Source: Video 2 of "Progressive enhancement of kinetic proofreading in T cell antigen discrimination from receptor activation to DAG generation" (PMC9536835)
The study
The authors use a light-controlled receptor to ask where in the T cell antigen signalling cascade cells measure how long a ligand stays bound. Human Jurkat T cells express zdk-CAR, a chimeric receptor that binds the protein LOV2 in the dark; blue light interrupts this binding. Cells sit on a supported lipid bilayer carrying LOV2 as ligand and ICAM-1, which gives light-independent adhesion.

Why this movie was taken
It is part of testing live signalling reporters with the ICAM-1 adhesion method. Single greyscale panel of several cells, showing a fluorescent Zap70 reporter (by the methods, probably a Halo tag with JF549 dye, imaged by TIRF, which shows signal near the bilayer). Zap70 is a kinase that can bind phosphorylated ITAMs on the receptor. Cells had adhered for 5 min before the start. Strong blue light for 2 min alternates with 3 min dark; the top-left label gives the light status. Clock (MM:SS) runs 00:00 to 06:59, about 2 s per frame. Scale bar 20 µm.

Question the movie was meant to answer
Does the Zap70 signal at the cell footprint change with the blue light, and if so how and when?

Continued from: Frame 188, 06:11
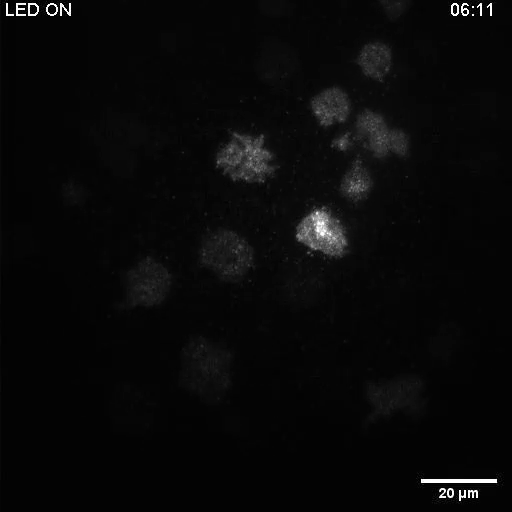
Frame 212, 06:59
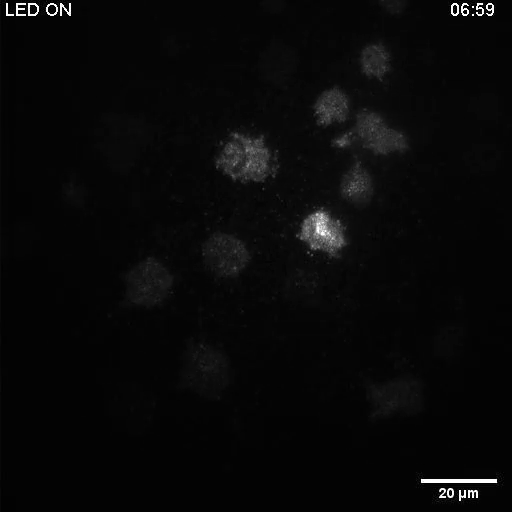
Zap70 remains at its light-on floor to the end of the second pulse, with no puncta rebuilding, while shape relaxation reaches cells that had resisted it. The densely filled cell loses its angular outline gradually, mostly by about 06:35, narrowing from about 12.5 to 11.5 µm and leaving small spots at its margin, possibly retraction fibres or membrane remnants. Its bright centre persists, slightly dimmer. The dim cell beside it becomes a smaller disc, and the spiky cell's ridges shorten and blur without much loss of area. Resistance to rounding at 06:11 was thus partly delay.

The two-lobed cell softens the cleft between its lobes by about 06:43, but its footprint does not grow and shrinks slightly. This is therefore relaxation of its outline, not new spreading, and fits the other cells.

Across both pulses, Zap70 clusters empty over seconds to tens of seconds, rebuild after a lag in the dark, and empty again while cells stay attached. Clustered Zap70 therefore reports ongoing ligand engagement reversibly; edge shape follows later and less consistently.

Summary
When zdk-CAR binds LOV2, Lck probably phosphorylates the receptor's ITAMs and Zap70 docks there, so puncta at the bilayer mark engaged receptor clusters. Most cells hold such puncta at 00:00, at the start of blue light. Zap70 leaves within seconds: punctate contrast halves in about 12 s, dims in place for tens of seconds and nears a floor by 01:07. Several cells also round up, yet all stay attached, consistent with ICAM-1 adhesion. After the light ends at about 02:01, Zap70 stays low for roughly 30 s in the fastest cells and over 1 min in the slowest. It then returns as small puncta, distinct from about 02:45, in most footprints by 03:15, while several cells spread again. Recovery is about 90% complete by 04:09 and creeps up until 05:00. Individual clusters and margins still change, so the plateau describes the population. The second pulse begins by 05:01. Puncta fade by 05:05–05:07, halve in about 8 s and approach the floor by about 05:27, and cells again lose spread area, mostly by 06:11. Zap70 stays low to 06:59, leaving a haze that is probably mainly cytosolic reporter.

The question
Yes: clustered Zap70 at the footprint falls in blue light and returns in the dark. Loss starts within seconds and is mostly complete in 30–60 s (00:00 to 01:07; 05:01 to 05:27). Recovery becomes visible after about 30 s, is half complete after about 80 s and takes about 2 min (02:01 to 04:09), reaching nearly the starting contrast on average. The movie answers this clearly for direction, reversibility and approximate timing. Recovery argues against bleaching as the main cause, and fading before most retraction argues against lost contact. It answers only partly for mechanism: LOV2 switching, ITAM dephosphorylation, Zap70 unbinding and receptor dispersal are not separated. The companion LOV2 movie helps, since bound ligand there disperses sooner in light than Zap70 does here, though in other cells. A direct effect of light also needs a control, such as light-insensitive ligand; in earlier work with this receptor, blue light did not change a downstream reporter, diacylglycerol, when LOV2 was absent (PMC6488292).

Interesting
1. Several cells round up after Zap70 puncta fade: half of the area change comes about 35–60 s into each pulse, against about 10 s for half of the puncta. Some cells resist, and one margin advances in light (01:07 to 02:01). Receptor signalling may sustain actin-driven spreading, as suggested by greater spreading with longer LOV2 binding in earlier work (PMC6488292), with LFA-1 supporting some contact without it. Moderate confidence. Image F-actin alongside Zap70, inhibit Arp2/3 or Rac, and illuminate cells on light-insensitive ligand.

2. The cell with large peripheral puncta rebuilds smaller, scattered ones, and no group survives the second pulse as strongly as its upper group did the first. Cluster size may grow with engagement time and slow Zap70 loss through rebinding. Low confidence, since this rests largely on one cell. Vary the dark interval and compare cluster size with decay rate, using a receptor label to separate dispersal from Zap70 unbinding.

3. The densely filled cell keeps a bright centre through both pulses, suggesting a largely ligand-independent Zap70 pool, cytosolic or vesicular. It still dims by roughly 10–15% in each pulse and partly recovers in the dark, and its brightest pixels are clipped, so some docked Zap70 probably contributes. High confidence that it persists, low about its identity. Test with an SH2-dead Zap70, a membrane marker and FRAP.

